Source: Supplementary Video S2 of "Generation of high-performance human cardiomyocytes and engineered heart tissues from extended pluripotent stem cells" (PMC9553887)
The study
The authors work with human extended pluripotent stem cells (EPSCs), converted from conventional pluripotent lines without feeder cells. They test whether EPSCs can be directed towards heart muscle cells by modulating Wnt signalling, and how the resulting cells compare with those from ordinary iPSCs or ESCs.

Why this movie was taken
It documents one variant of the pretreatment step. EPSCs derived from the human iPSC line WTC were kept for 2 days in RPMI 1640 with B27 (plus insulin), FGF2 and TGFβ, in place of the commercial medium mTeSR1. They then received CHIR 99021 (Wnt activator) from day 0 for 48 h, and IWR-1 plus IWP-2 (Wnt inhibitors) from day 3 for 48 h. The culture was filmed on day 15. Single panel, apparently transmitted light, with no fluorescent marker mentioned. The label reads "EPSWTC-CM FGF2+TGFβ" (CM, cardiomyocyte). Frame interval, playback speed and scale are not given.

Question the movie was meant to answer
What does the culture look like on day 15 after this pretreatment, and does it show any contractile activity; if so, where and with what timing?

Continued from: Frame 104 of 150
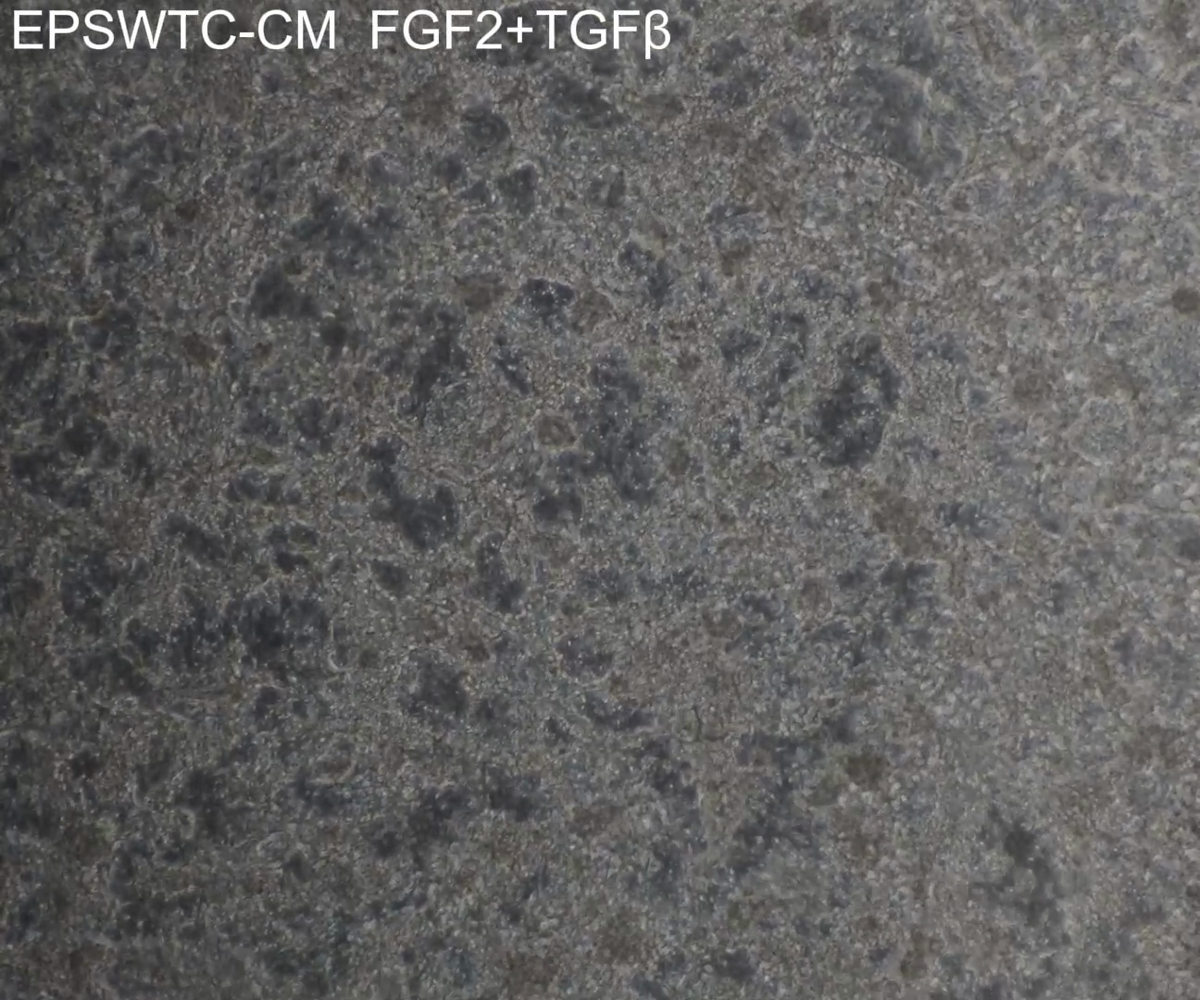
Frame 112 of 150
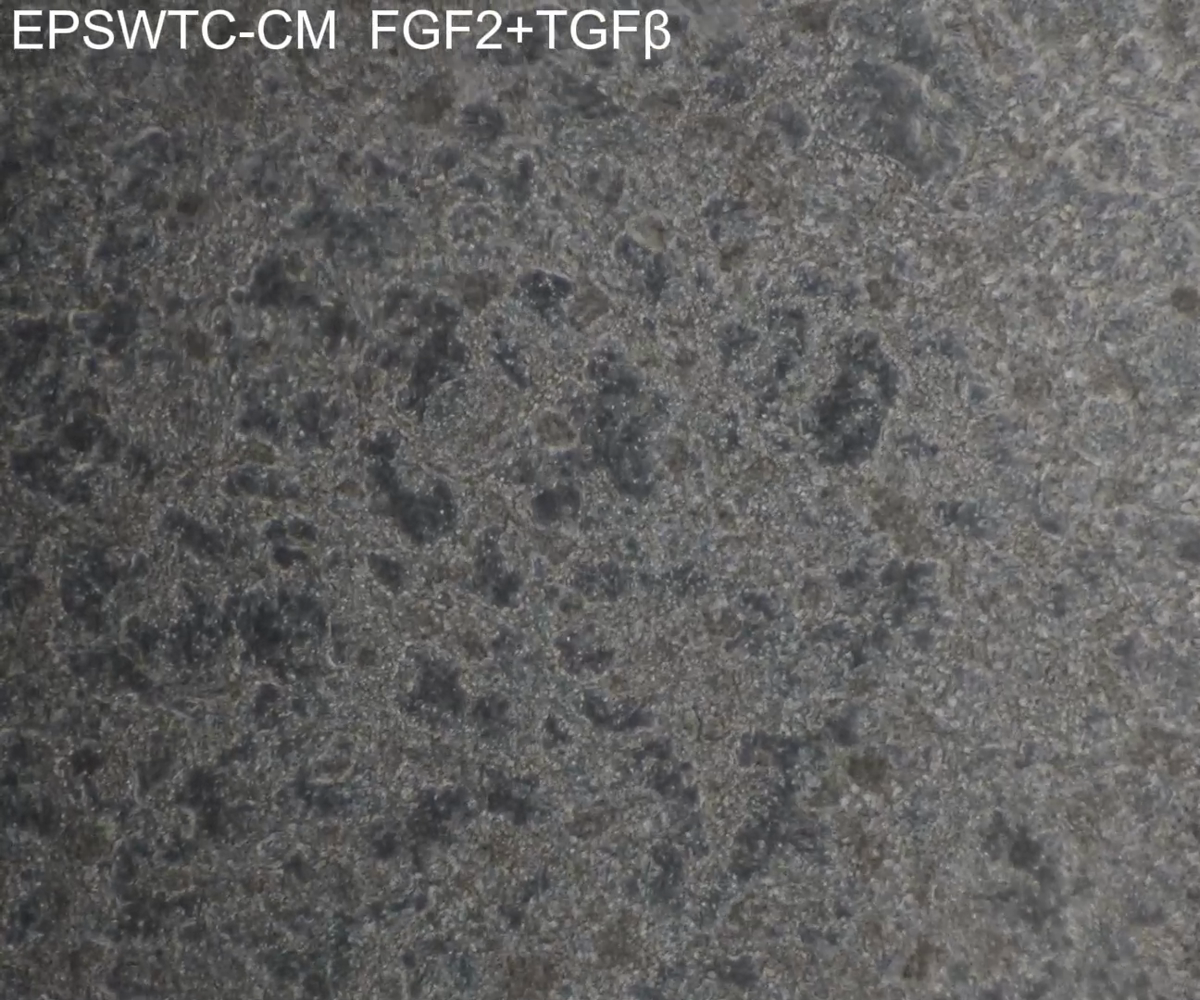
The fourth wave leaves by the lower right as a fifth enters the upper left, again without a pause between them. Patches at the bottom and lower right move down as the outgoing front reaches them. The upper central patches glide upward by about 0.8% of the field's height and the middle follows more weakly, a graded displacement expected of a linked sheet pulled from upstream. Late in the interval the uppermost left patches reverse downward and their cells blur.

The order is informative. Tissue is stretched first, toward the side from which the wave comes, and is squeezed only afterwards, when its own reversal begins. Pull by cells already contracting upstream explains this better than recoil from below, because recoil would not be timed to the arrival of each front.

Stretch can alter excitability in heart muscle through mechanosensitive channels, but nothing here shows that it triggers the next contraction. Arrivals near frames 17, 48, 79 and 110 keep the 31-frame spacing.

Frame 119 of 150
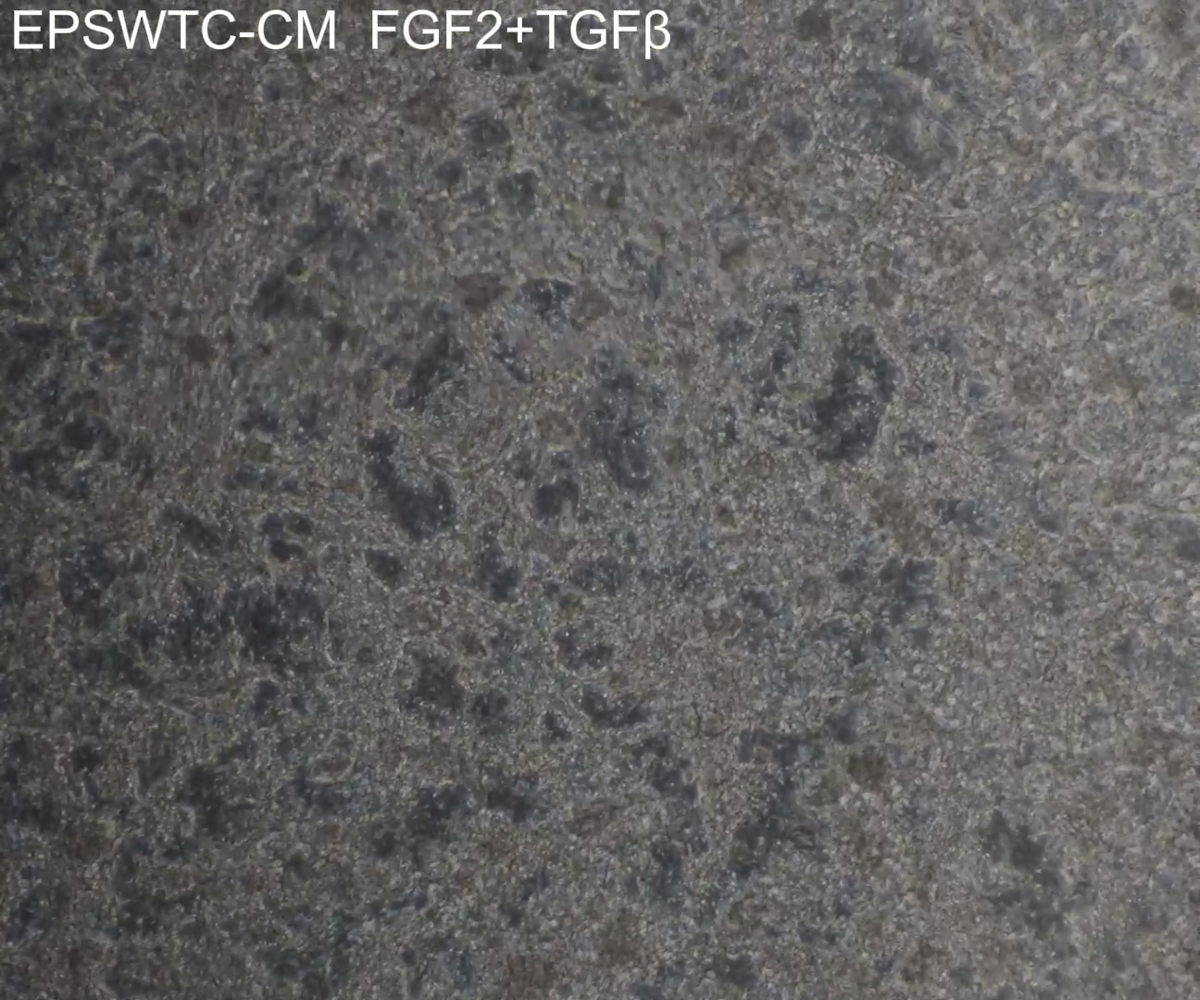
The fifth wave of contraction spreads through the upper central patches, probably as cardiomyocytes there are activated in turn. Upper left patches drop by nearly 1% of the field's height, those at the upper edge of the central group reverse and follow, and the middle and tissue below are still drawn up. Landmarks approaching from both sides mean that the tissue between shortens, and its area falls about 4–5% below its average.

The lower right is finishing the fourth wave and moves down, while the right edge is drawn slightly up. The dark clump in the upper left darkens and fades as before.

The path, amplitude and interval match earlier waves. One source could be a pacemaking group outside the field. Another is a wave circulating around a closed route, which in rings of hiPSC-cardiomyocytes starts spontaneously and keeps beating regular and fast [PMC7070090]. Both would deliver a regular train, and no centre of rotation or starting point lies inside this field.

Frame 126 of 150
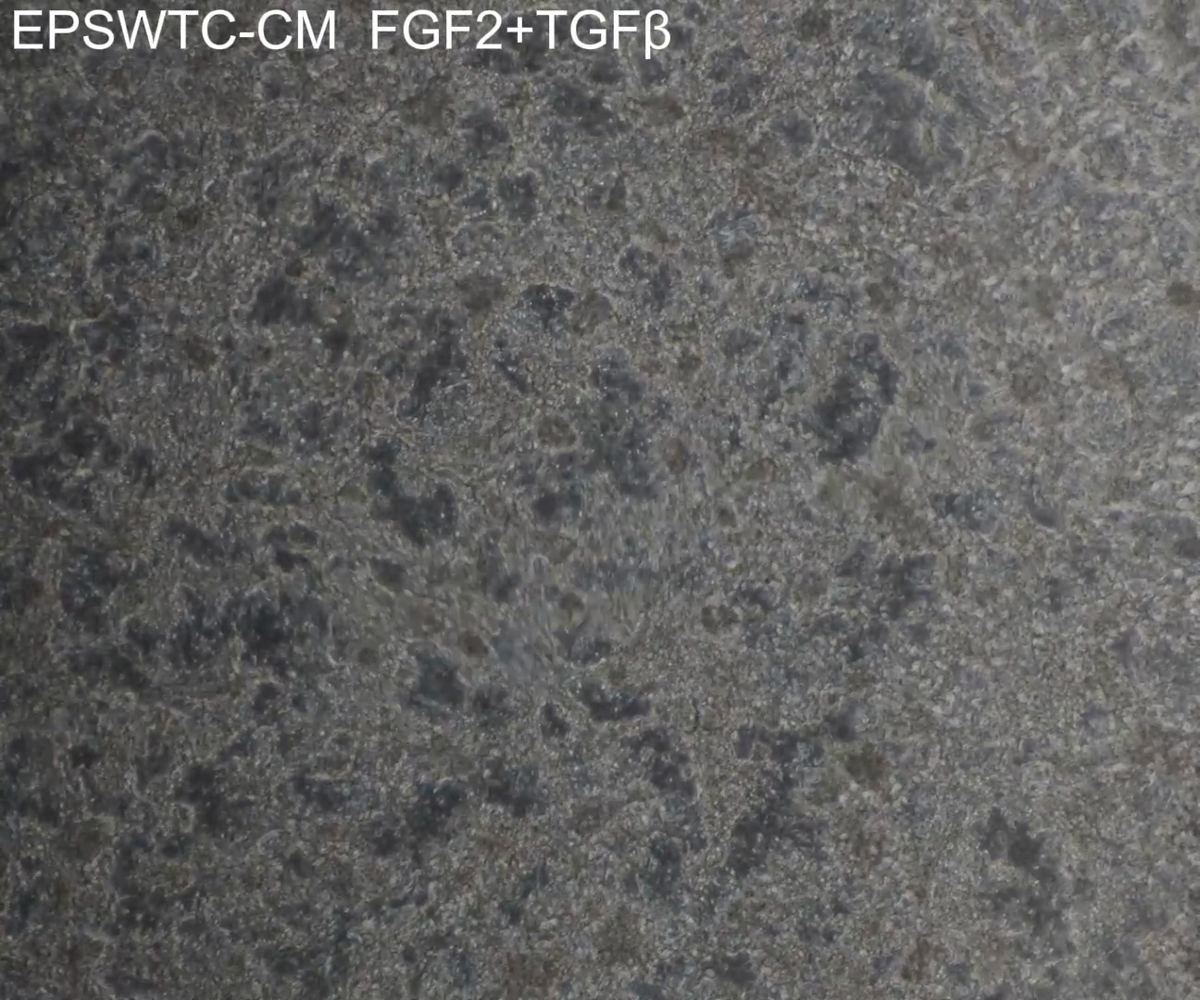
The fifth wave crosses the middle of the sheet. The upper central patches, left flank and middle drop by about 0.6–0.8% of the field's height, and the tissue below, the lower sheet and the right edge are drawn up toward them, so the band between is squeezed once more. Behind it the upper left has regained its granular texture and is about to drift back.

The middle has now been crossed near frames 2, 33, 64, 95 and 126, close to 31 frames each time. The match is not perfect. Each beat runs about a tenth of a frame ahead of the one before, and the lead adds up steadily, so the true period is slightly shorter than 31 frames. Replaying one clip would keep the tissue exactly in step, so these are successive beats and not a loop.

Regularity this tight fits a single stable source driving the whole field, with each cycle waiting for the same recovery. A group of independently beating cells would be expected to wander more.

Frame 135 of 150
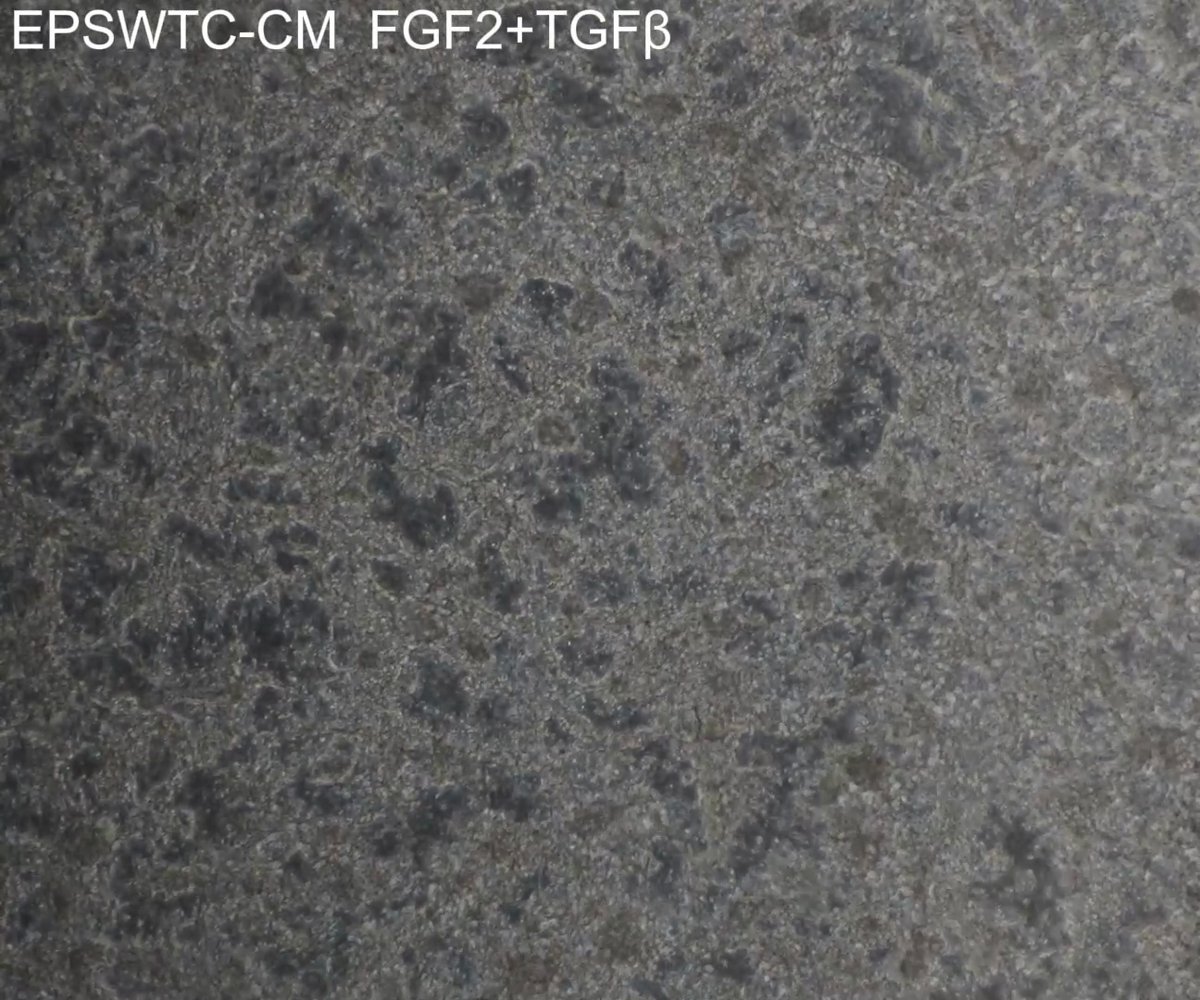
The fifth wave passes into the lower sheet and the tissue it has left relaxes. Cells below the centre move down by about 1% of the field's height, the lower left follows, and the lower right is drawn up until the front reaches it. The squeeze lies between these movements, so downward motion here is shortening at the front, and the upper patches, which glide back upward, are the ones lengthening.

Streaks move down with the front and cells behind it recover their granular texture. Blur therefore reports local speed, and its order can be trusted because the displacement of sharp landmarks follows the same order.

The fourth wave left the middle in the same way about 31 frames earlier. What the order means electrically is less certain. In other hiPSC-cardiomyocyte sheets, the first visible contraction does not always follow the electrical sequence [PMC7511828], so conduction is the likeliest cause of this wave but would need a voltage or Ca²⁺ signal to confirm it.

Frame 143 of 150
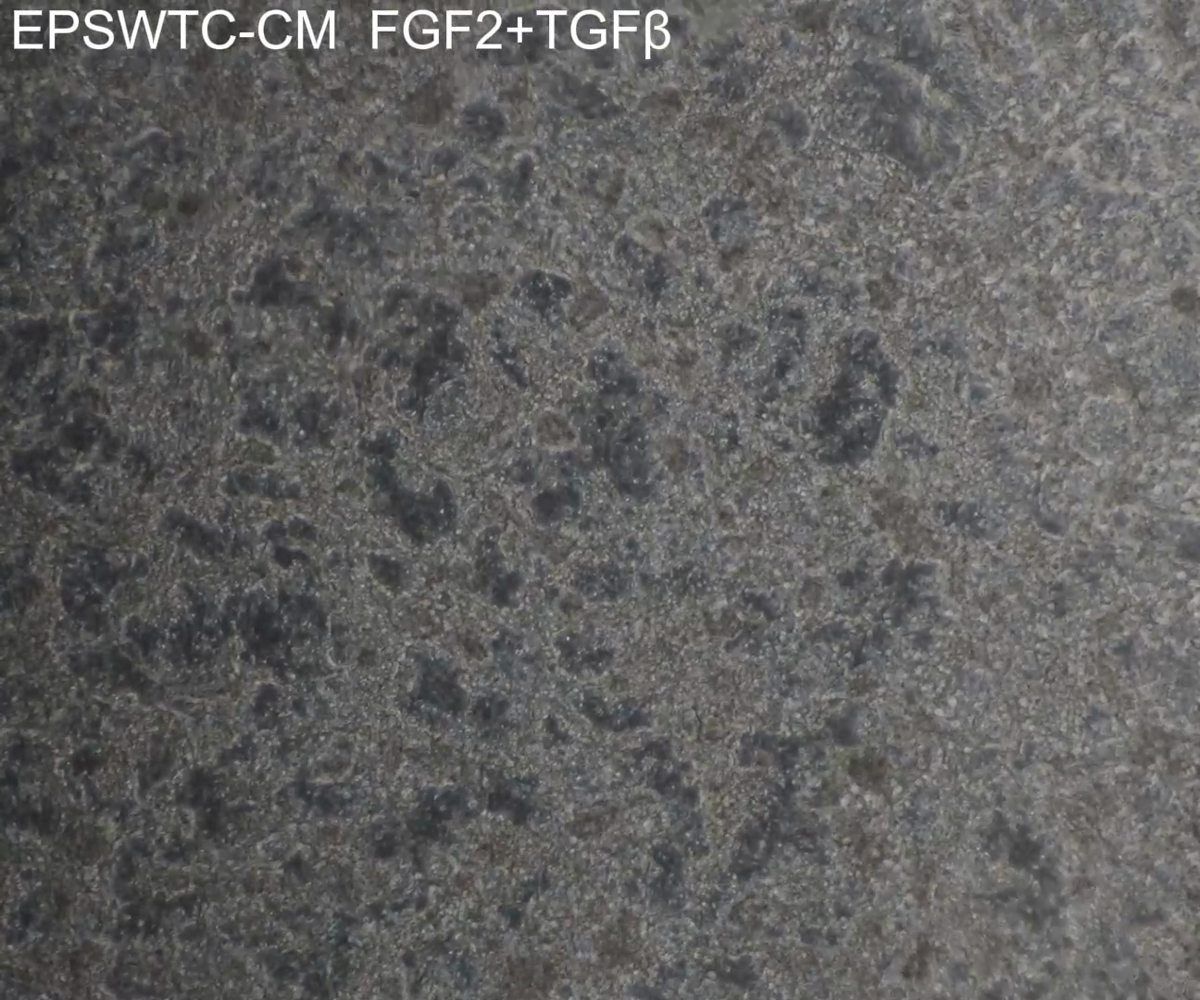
The fifth wave runs out through the lower right and a sixth enters the upper left, so once more no common rest separates them. Patches at the bottom and lower right move down with the outgoing front. The upper central patches glide upward by about 0.8% of the field's height, and in the last few frames the uppermost left patches reverse downward as the new front arrives.

The upward glide before reversal has now been seen in five arrivals. Cells upstream shorten first and stretch quieter tissue toward them, which then shortens in its turn. This follows naturally from a travelling contraction in a linked sheet and needs no separate recoil.

The glide is as large as in earlier beats, so the contraction is neither fading nor speeding up. Repeated arrival, squeeze and recovery in sequence across the field best fit spontaneous, propagated beating, and so a functional, mechanically continuous cardiac tissue after this pretreatment. Cardiomyocyte yield and beats per minute remain unknown.

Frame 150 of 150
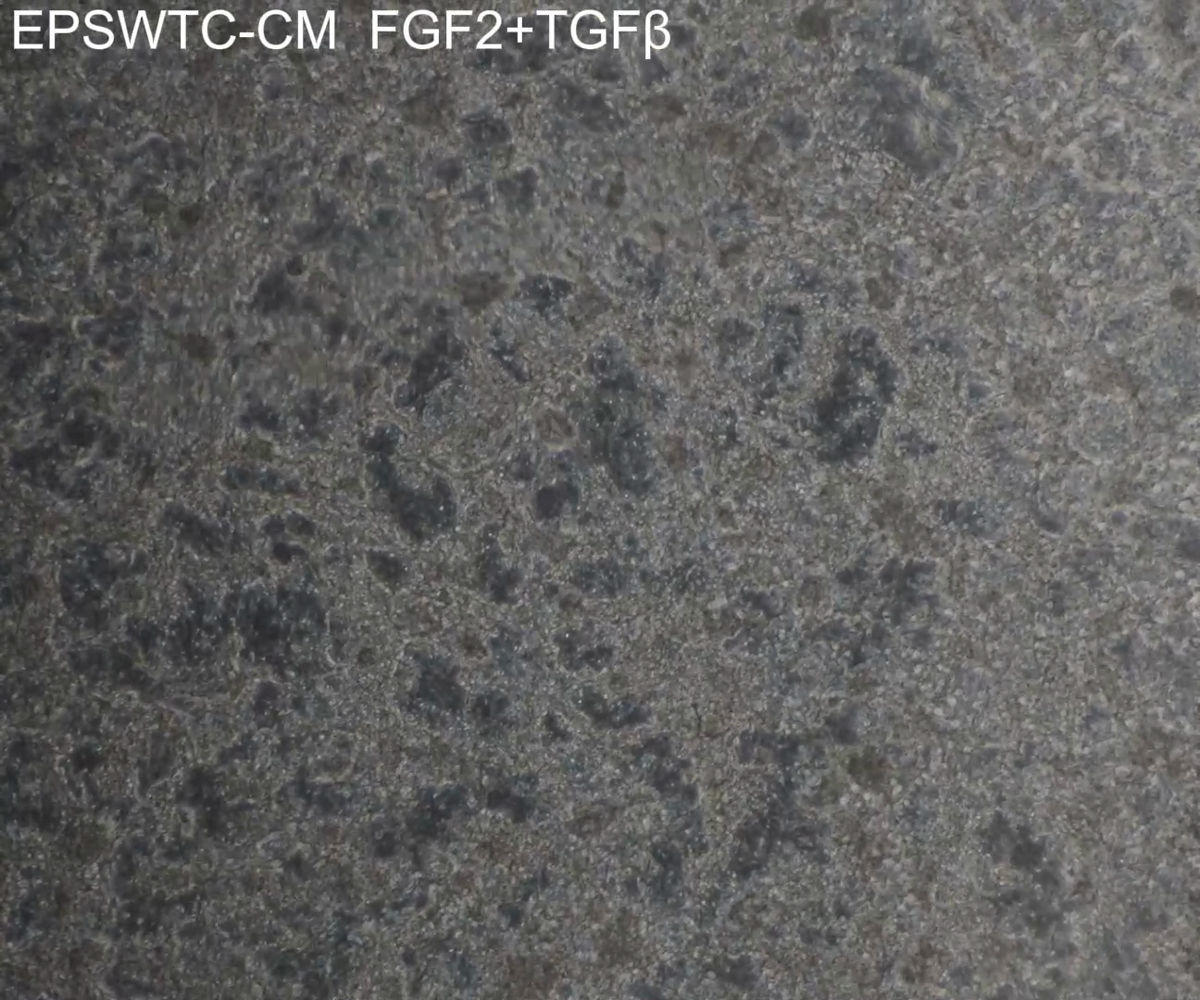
The sixth wave of contraction is moving into the upper central patches as the movie ends, probably with cardiomyocytes there shortening in turn. Patches near the upper left drop by about 0.7% of the field's height, those at the upper edge of the central group finish their upward glide and reverse, and the middle and the tissue below are still drawn up, so the tissue between is squeezed. The lower right moves down as the fifth wave ends there. The apparent hold in the last three frames is a repeated image and not a pause in the tissue.

The dark clump in the upper left is darkest early in the interval, as the front arrives, and then fades, as in earlier beats.

The fifth wave stood here about 31 frames earlier. Contraction waves have crossed the sheet from upper left to lower right at a constant interval and strength, best explained by depolarisation and Ca²⁺ release relayed between coupled cardiomyocytes. Neither was recorded, and cell identity, conduction speed in real units and beat rate cannot be read from this movie.

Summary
By day 15 the EPSC-derived cells form a confluent, partly multilayered sheet through which contraction travels as a wave, from upper left to lower right. The first wave was already in the middle at frame 1. Later waves entered the upper left near frames 17, 48, 79, 110 and 141 and crossed the middle near frames 33, 64, 95 and 126; the sixth was still in the upper tissue when the movie ended. The period is about 31 frames.

Each region takes the same course in its turn. It is drawn slowly toward the oncoming wave, by up to about 1% of the field's height, then reverses rapidly as it is squeezed, with local area falling by up to about 5%, and then lengthens again. A front needs about one whole beat to cross the field, so a new wave enters as the old one leaves and the sheet never rests as a whole. In other pluripotent-derived cardiomyocytes, depolarisation raises Ca²⁺, sarcomeres shorten, gap junctions pass the depolarisation on, and Ca²⁺ removal permits relaxation. That cycle probably drives these waves, although neither voltage nor Ca²⁺ was recorded.

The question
On day 15 the culture is a dense, continuous sheet with scattered raised patches and brownish clumps, and it contracts rhythmically. Movement is found across the whole field. It is strongest in the upper central tissue, about 1.5% of the field's height in all, and weakest in part of the lower left and along the right edge, at about a third of that. Timing is very regular: matching stages recur every 31 frames, with each beat only about a tenth of a frame early, a lead that accumulates from beat to beat. That growing lead shows that the beats are real and not a looped clip. Fixed video refresh cannot produce the displacement of sharp landmarks. The culture pretreated with mTeSR1 (Video S1) also shows a travelling contraction, running in a different direction (left to right), so the wave is neither special to FGF2+TGFβ nor imposed by the camera. Beat rate needs the frame interval; cell identity, cardiomyocyte yield and any advantage over mTeSR1 remain unanswered.

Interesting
Successive fronts are only about one field width apart. In hiPSC-cardiomyocyte layers paced conduction reaches about 9–11 cm/s [PMC7844414], which would put fronts centimetres apart. In mouse stem-cell-derived cardiomyocytes, slow conduction goes with low connexin 43 and low excitability [PMC4585316]. Conduction here may likewise be slow. The short spacing is secure relative to the field, but its size and cause are not known. A scale bar, the frame interval, voltage imaging and connexin 43 staining would test this.

The source lies outside the field. It may be a fixed pacemaking group or a wave circulating around a closed path, as happens spontaneously in rings of hiPSC-cardiomyocytes [PMC7070090]. The steady interval and constant direction fit both. Imaging the whole well, or checking whether a single premature stimulus resets or stops the rhythm, would separate them.

Tissue is pulled toward each wave before it shortens. The order is secure; that the pull is passive stretch by cells contracting upstream is likely. Whether stretch affects the timing of the next contraction is a guess. In other sheets visible contraction does not always follow the electrical order [PMC7511828], so simultaneous Ca²⁺ and displacement mapping, with and without a contraction blocker, would show whether the electrical wave runs alone.

